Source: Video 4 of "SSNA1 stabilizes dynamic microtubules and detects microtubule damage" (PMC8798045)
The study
The authors mix purified proteins in flow chambers and use TIRF microscopy to test what human SSNA1 does on dynamic microtubule ends and on microtubule lattices. There are no cells.

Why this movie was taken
It belongs to the lattice-damage experiments. Microtubules stabilised with GMPCPP (a slowly hydrolysed GTP analogue), labelled "Seeds", were fixed to a coverslip and incubated for 5 min with 100 nM human spastin, a microtubule-severing enzyme, and 1 mM ATP, to generate damage in the lattice. The spastin mix was washed out and 5 µM SSNA1 labelled with Alexa Fluor 647 was introduced at 0 min. Three panels show the same field: left, fluorescent tubulin of the seeds (greyscale); middle, SSNA1 (greyscale); right, merge with seeds red and SSNA1 cyan. Frames were taken every 10 s; the printed clock (min:s) runs from 00:00 to 10:00. Scale bar 5 µm. No untreated control is shown in this file.

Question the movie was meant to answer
Where, if anywhere, does SSNA1 bind on spastin-treated microtubules, and how does its signal compare with the tubulin signal over time?

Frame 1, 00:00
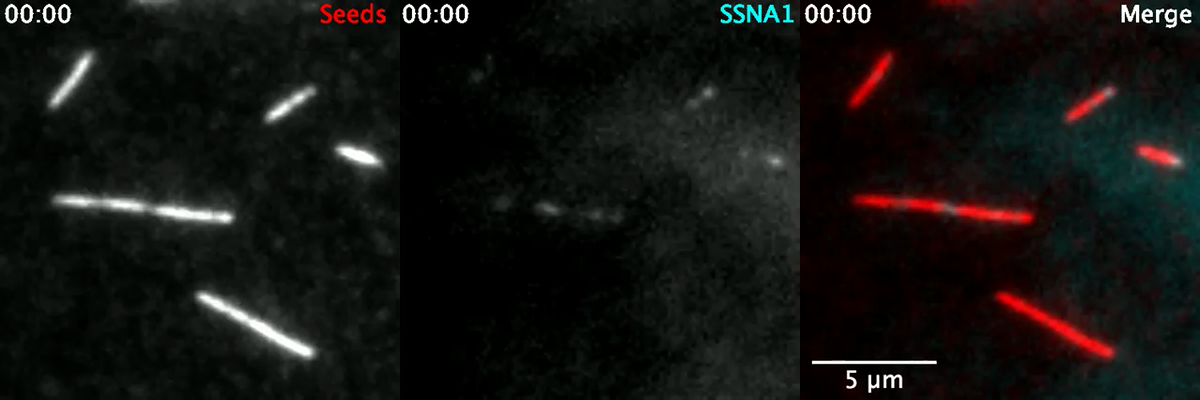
The parts here are stabilised microtubules, the damage left in them, and SSNA1. A microtubule is a tube of αβ-tubulin dimers. GMPCPP resists hydrolysis, so these seeds should neither grow nor shrink quickly, and gaps in their walls can persist. Spastin, a hexameric AAA ATPase, is known to use ATP to pull tubulin by its C-terminal tails and extract dimers, which can leave nanoscale holes before a full cut (PMC13229199). SSNA1 is a small coiled-coil protein that self-assembles into fibrils in other work (PMC11722292). The experiment asks whether it binds the whole lattice or prefers places where the lattice is open.

Spastin has been washed out, and the seeds survive as separate filaments. The longest has uneven tubulin signal along its length, consistent with local loss of dimers, though uneven labelling could look similar. SSNA1 is only beginning to bind: a few weak spots sit along that filament, the clearest over a dimmer stretch of tubulin, and others lie at the tips and within two short seeds on the right, strongest at a tip, where protofilament ends are exposed. The upper-left short seed has two barely visible spots, and the lower diagonal seed almost none. The diffuse haze is probably unbound SSNA1 in solution, unevenly lit. This patchiness suggests local binding sites, but without an untreated control it cannot be attributed to damage.

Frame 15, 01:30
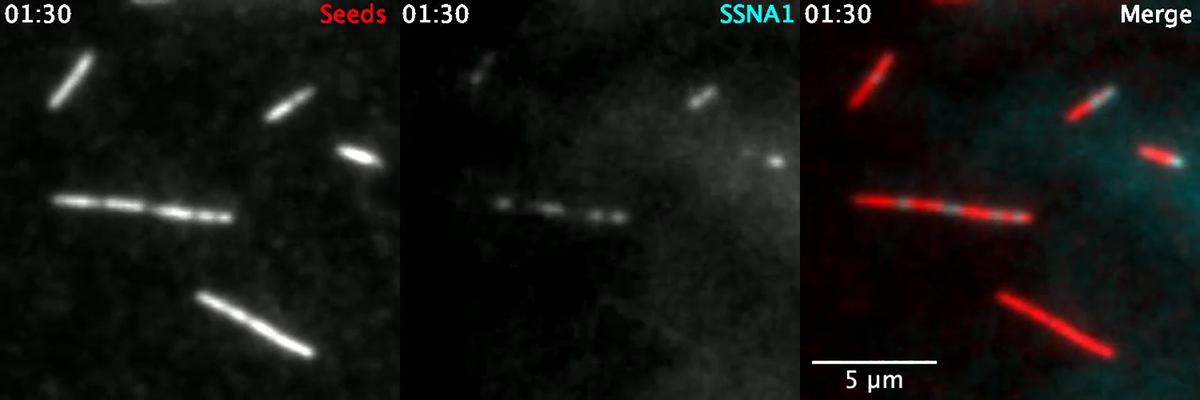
SSNA1 is accumulating at the sites it marked at the start, rather than coating the seeds. On the longest filament its four main spots brighten gradually and separate more clearly without sliding, and they sit at or beside dimmer stretches of tubulin. SSNA1 also builds up on one half of the upper-right short seed, at one tip of its neighbour and, more weakly, at two spots on the upper-left seed, while the lower diagonal seed stays nearly bare though it sits in the same solution. Fixed sites that fill over tens of seconds suggest stable retention, perhaps with SSNA1 molecules recruiting each other. A bright SSNA1 cluster beside the long seed at 01:10 is gone 10 s later, so not every particle that comes near is held.

Tubulin is already fading where SSNA1 collects. It drops by 12–17% at the long seed's four sites and by about 20% in the SSNA1-rich half of the upper-right seed, but by at most about 5% in the long seed's sparse stretches. A focus change would dim those too, so the loss is local. Dimers leaving exposed edges could cause it, or the SSNA1 dye quenching the tubulin dye; residual spastin is less likely, because its ATP was presumably washed out with it. The match with gaps strengthens the case for binding to open lattice, though it does not prove it.

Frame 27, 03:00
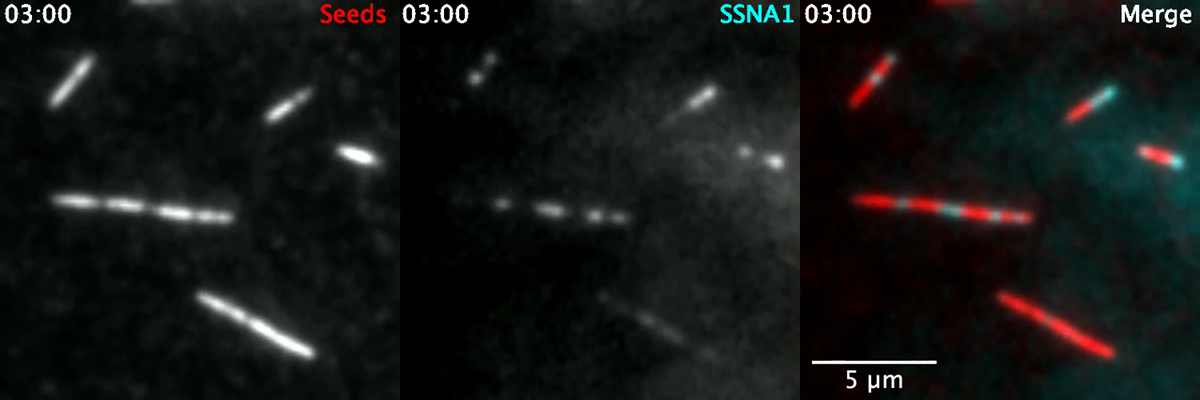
SSNA1 is still loading onto the sites it already holds and is now occupying weaker ones. On the long seed the third spot and the broad central one brighten most, by roughly a half and a third, as expected if bound SSNA1 is retained and more joins it. The tip site behaves differently: it outshines the third spot until 02:40, then loses about a quarter of its SSNA1 at 02:50 while its neighbour does not change. A cluster of SSNA1 probably left, so retention there is not permanent. The two spots on the upper-left short seed become distinct, at mid-length and near one tip, and the weaker tip of the rightmost seed fills. On the upper-right seed, SSNA1 is strongest on the dimmer half, with a faint tail toward the brighter half.

The lower diagonal seed was slow rather than resistant: from about 02:00 it acquires faint, patchy SSNA1, strongest near a slight tubulin dip. Seeds probably differ in how many openings they offer, although weak binding to intact lattice could also contribute.

Tubulin goes on fading at the occupied sites, by about a quarter at the far end of the upper-right seed and by 10–20% at the long seed's sites, against 1–5% between them. The visible gaps therefore deepen gradually instead of staying as spastin left them.

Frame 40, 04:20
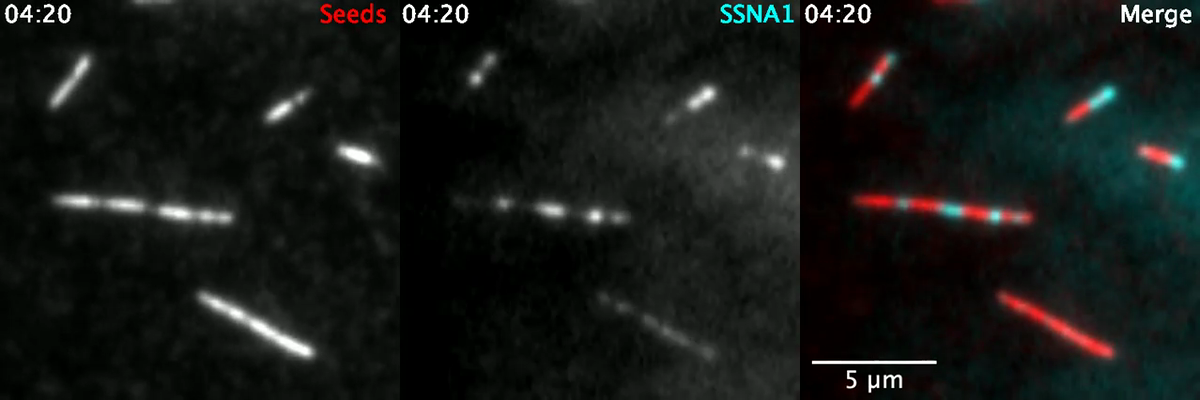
SSNA1 keeps loading onto fixed sites, but the sites now fill at different rates. On the long seed, the third spot brightens most and becomes a compact peak rivalling the broad central patch, while its neighbour at the seed tip hardly gains. Because these two sites lie about 0.9 µm apart in the same solution, and the tip site earlier held as much SSNA1, neither supply nor the amount already bound can explain the difference alone. Local capacity or affinity, such as the size of the opening, probably sets the rate. Neither spot visibly spreads, so SSNA1 is not coating outward from them. The upper-left seed's mid-length spot also grows by about half.

The lower diagonal seed now carries faint, beaded SSNA1 along most of its length, although its tubulin looks nearly continuous. SSNA1 may be finding openings too small to see as tubulin dips, or binding intact lattice. The second is plausible, since undamaged GMPCPP microtubules in another movie of this study become coated along their whole length within 5 min.

On the upper-right seed, the faint SSNA1 tail condenses into a small separate spot by 04:10. The tubulin in its SSNA1-rich half keeps fading while the other half holds, which points to local dimer loss or dye quenching rather than focus.

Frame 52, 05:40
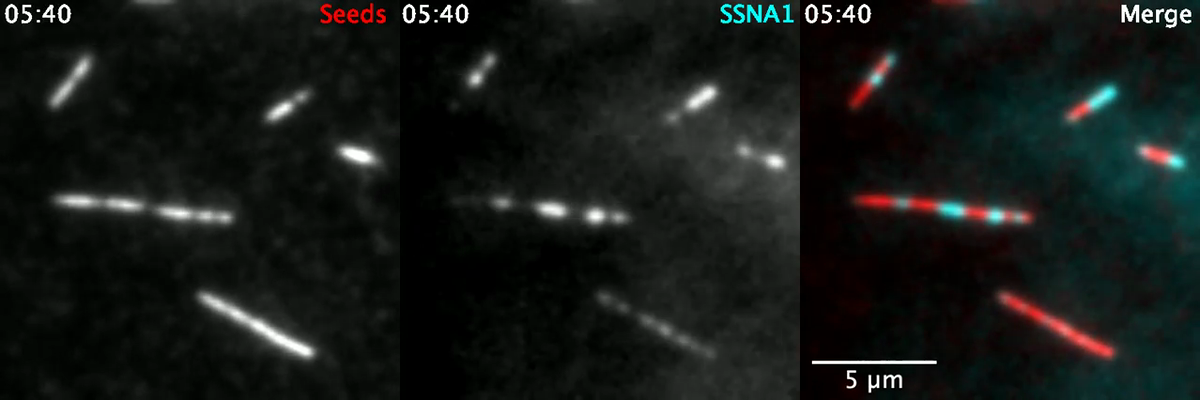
SSNA1 is now mostly deepening its hold on established sites rather than finding new ones. On the long seed, the broad central patch gains about a quarter more SSNA1 and the compact third spot a little, with its display now close to saturation, while the first and tip sites gain but stay weaker. The stretches between them remain nearly bare. Each main spot lies over a tubulin dip, so the two signals alternate along the filament. That fits retention at open lattice, with SSNA1 perhaps joining SSNA1 already bound, better than uniform coating.

On the upper-right seed, SSNA1 evens out from two lobes into an almost continuous bar over the tubulin-poor half. Neighbouring sites there have probably filled until they blur together. Its small separate spot strengthens, most clearly around 05:30. The lower diagonal seed remains weakly beaded, so time in the same solution has not let it catch up.

The tubulin pattern changes less than before: the central dip and the tip region of the upper-left seed fade a little more, the other dips hardly change, and none refills. Refilling is not expected, since no free tubulin is listed, so SSNA1 is accumulating at these sites without visibly restoring tubulin.

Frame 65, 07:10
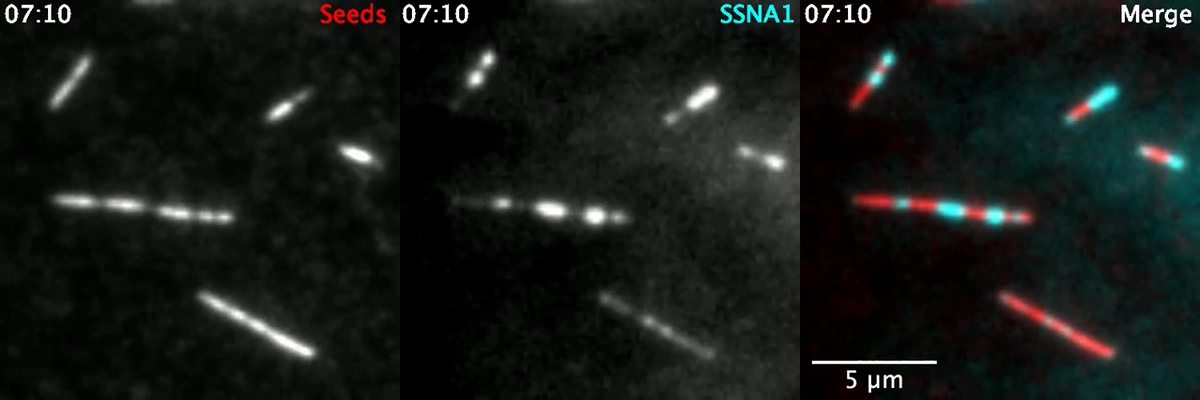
SSNA1 now gains most abruptly on the upper-left short seed. Its mid-length spot, which has grown since the first minutes, brightens a little more at about 06:20. The spot near its tip, nearly level for a minute, then jumps by almost half between 06:30 and 06:40, steps up again by 07:10, and stays in place. The mid-length spot does not jump with it, so focus is not the cause. Gradual joining of single molecules would look smoother; a preassembled SSNA1 cluster or short fibril probably docked, though fast growth after nucleation is also possible. Supply is clearly not exhausted.

On the long seed the first site also gains, by over 40%, while the tip site gains little. The central patch and third spot look as if they are filling up, but their display is saturating, so a plateau cannot be claimed.

Tubulin under the upper-left tip spot does not dim as SSNA1 jumps there. Strong quenching of the tubulin dye would act at once, so it is unlikely at this site, unless the added SSNA1 sits too far from the wall. The long seed's third dip and both ends of the rightmost seed fade by 10–16%. Slight tubulin dips also lie near the mid-length beads on the lower diagonal seed, so some of its weak binding may mark small openings.

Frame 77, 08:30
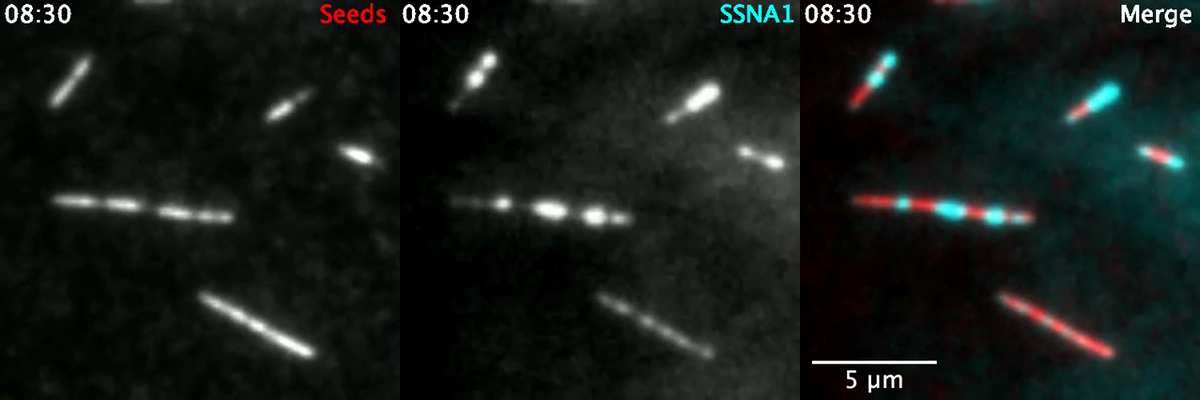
SSNA1 keeps adding to the pattern it has already built, and no new major site appears. Sites whose signal can still be read gain by roughly a tenth to a fifth: the long seed's first site, one tip of the rightmost seed, and more modestly the long seed's tip. All hold their places, so loading continues where capacity remains. The strong sites are at display saturation, so whether they have stopped cannot be read. The long seed's lattice between spots hardly gains any SSNA1, which argues against SSNA1 spreading along the wall from its sites. Growth probably stays confined to local openings or existing SSNA1 assemblies.

The lower diagonal seed shows its row of SSNA1 beads a little more evenly and gains in proportion, but remains much weaker, so extra time has still not erased the difference between seeds. On the upper-right seed, the stretch between the small spot and the main bar fills by about half, so the two now look joined.

Tubulin dips persist without refilling, and no seed breaks apart. Tubulin fades by 7–16% at most strongly occupied sites, including both ends of the rightmost seed, but by no more than about 6% along the long seed's sparse stretches. Bleaching would dim both alike, so dimer loss or quenching at the sites is more likely.

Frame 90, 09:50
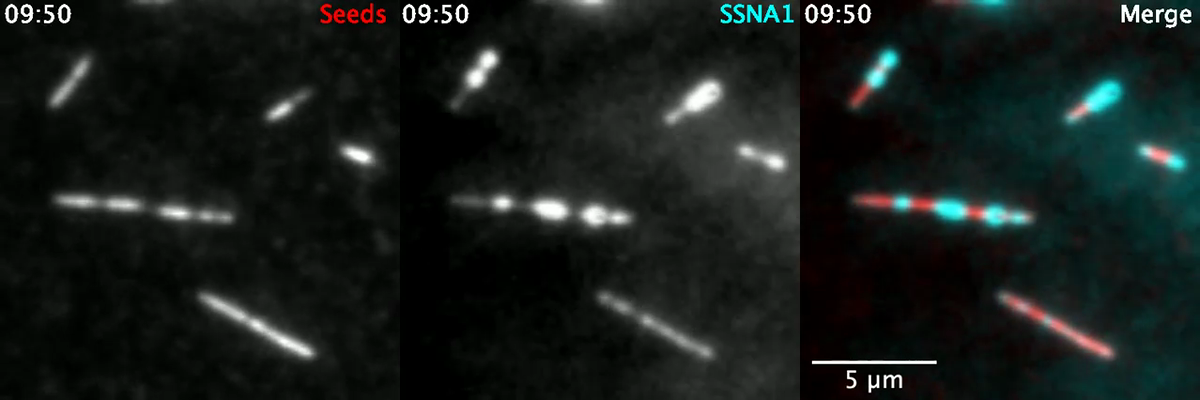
SSNA1 has settled on where it binds but not on how much: the sites chosen early keep their protein and their places, no new major site opens, and several still load. On the long seed the tip site gains about a third, part of it in a step at 09:30, which could be another cluster docking, while the first site nearly levels off. The end stretch beyond the first site carries a faint, more even SSNA1 signal, and the lower diagonal seed gains about a quarter, so weak binding outside the main spots continues to build.

From about 09:00 to 09:30 the third spot acquires a small dim notch facing the tip site, which persists. It could reflect uneven SSNA1 packing or local loss, but a similar dim centre appears at the same time in the bright bar on the upper-right seed, so an imaging limit in the brightest spots is more likely. The upper-left seed's swelling at 09:10 is gone by 09:20, probably an SSNA1 cluster that touched without staying.

Tubulin dips remain open and no seed breaks. Tubulin now fades only slightly, and almost as much on parts of the sparse lattice as at most sites. Over ten minutes, SSNA1 concentrates mainly where tubulin is sparse, consistent with damage recognition, though without an untreated control spastin's role remains unproven.

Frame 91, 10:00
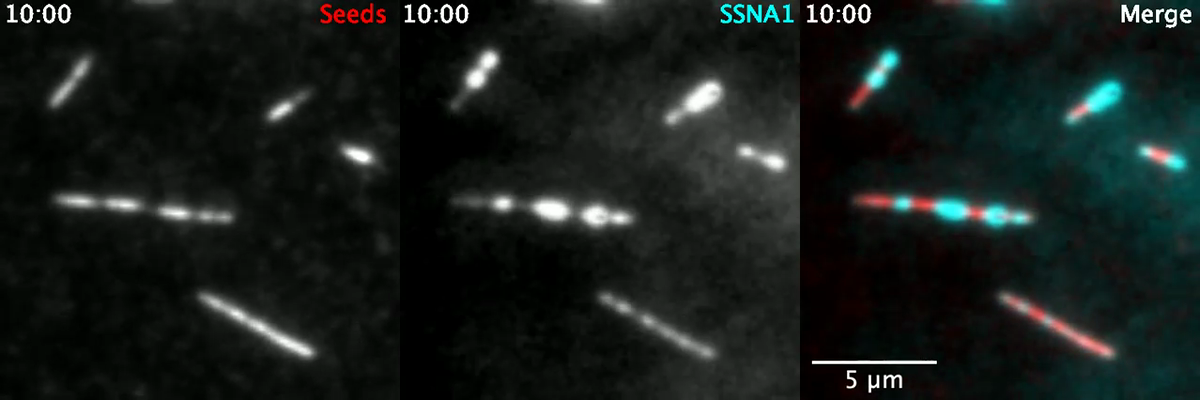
SSNA1 does not visibly change over these last 10 s. Every site on the long seed and the short seeds keeps its place and strength, and the stretches between the main spots carry only weak SSNA1. SSNA1 is therefore held stably as a population, though individual molecules could still exchange unseen. The notch in the third spot also persists, which still cannot separate uneven packing from an imaging limit.

The movie's answer is that SSNA1 concentrates at discrete sites, mostly where tubulin is sparse, with weak beaded binding elsewhere. The long seed's first and central dips were already clear at 00:00, before much SSNA1 had bound, so SSNA1 probably found existing openings there. The third and tip dips were shallow then and deepened as SSNA1 loaded, so those openings either grew under SSNA1 or were too small to see at first. Part of the dimming could be Alexa 647 quenching the tubulin dye, so it need not all mean dimer loss. Spastin as the cause of the openings remains an inference without an untreated control.

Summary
SSNA1 binds microtubules at separate, fixed sites and accumulates there. The GMPCPP seeds resist depolymerisation, so gaps left by spastin, which is known to extract tubulin dimers (PMC13229199), could persist after washout. At 00:00, SSNA1 forms faint spots on the long seed, which already has uneven tubulin, and on the short seeds. By 03:00 four spots stand out on the long seed, at or beside tubulin dips that have deepened, and the tip spot has lost about a quarter of its SSNA1 at 02:50. By 05:40 the central and third sites dominate, a nearly continuous SSNA1 bar covers half of the upper-right seed, and the lower diagonal seed carries only weak beads. The upper-left seed loads from the first minutes, and its tip spot jumps at 06:40. By 10:00 sites have not slid, no seed has broken and dips have not refilled, but weaker sites are still gaining. SSNA1 is probably retained at exposed lattice and recruits more SSNA1, some perhaps arriving as clusters, although recruitment is not directly shown. Display saturation hides whether the strongest sites have plateaued.

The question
The movie answers partly. It clearly shows that SSNA1 concentrates at discrete sites, and that its signal rises over minutes while tubulin there falls. The long seed shows this alternation best at 03:00, 05:40 and 08:30. Binding is not exclusive: the lower diagonal seed gains weak beads along nearly continuous tubulin. The nearest comparison, another movie of this study, shows undamaged GMPCPP microtubules coated along their whole length within 5 min, without tubulin dimming. Strong patchiness is therefore not how SSNA1 always binds, and preference for damage is likely. That movie used a different SSNA1 dye and a lower concentration, so it is not a matched control and spastin's role is unproven. At 00:00 the long seed's first and central dips are clear, but its third and tip dips are shallow and the upper-right seed's halves differ less, so much of the contrast developed as SSNA1 loaded.

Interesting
1. Tubulin dims by about 30–60% where SSNA1 accumulates strongly, and by about 5–20% along sparse stretches of the long and upper-left seeds, between 00:00 and 10:00. Dimer loss from open edges, residual spastin, or dye quenching by Alexa 647 could explain it. On the upper-left tip, SSNA1 jumps by almost half at 06:40 without tubulin dimming, which argues against strong quenching there. The dimming is certain, its cause unknown. Test with unlabelled SSNA1, seeds without spastin, and acceptor bleaching.

2. Sites load at different rates in the same solution, and some change in steps: a loss at 02:50 on the long seed's tip, gains at 06:40 on the upper-left tip and 09:30 on the long tip. This could mean different opening sizes plus SSNA1 arriving and leaving as preassembled clusters. I am confident of the 06:40 step, less so of the smaller ones or of clusters. Test with single-molecule imaging, assembly-deficient mutants, and gap measurements by electron microscopy.

3. SSNA1 favours one half or end of several seeds: the upper-left and upper-right seeds, and the long seed, whose opposite end stays weak. This could reflect microtubule polarity or chance damage. Confidence is low with so few seeds. Test with polarity-marked seeds, with and without spastin.

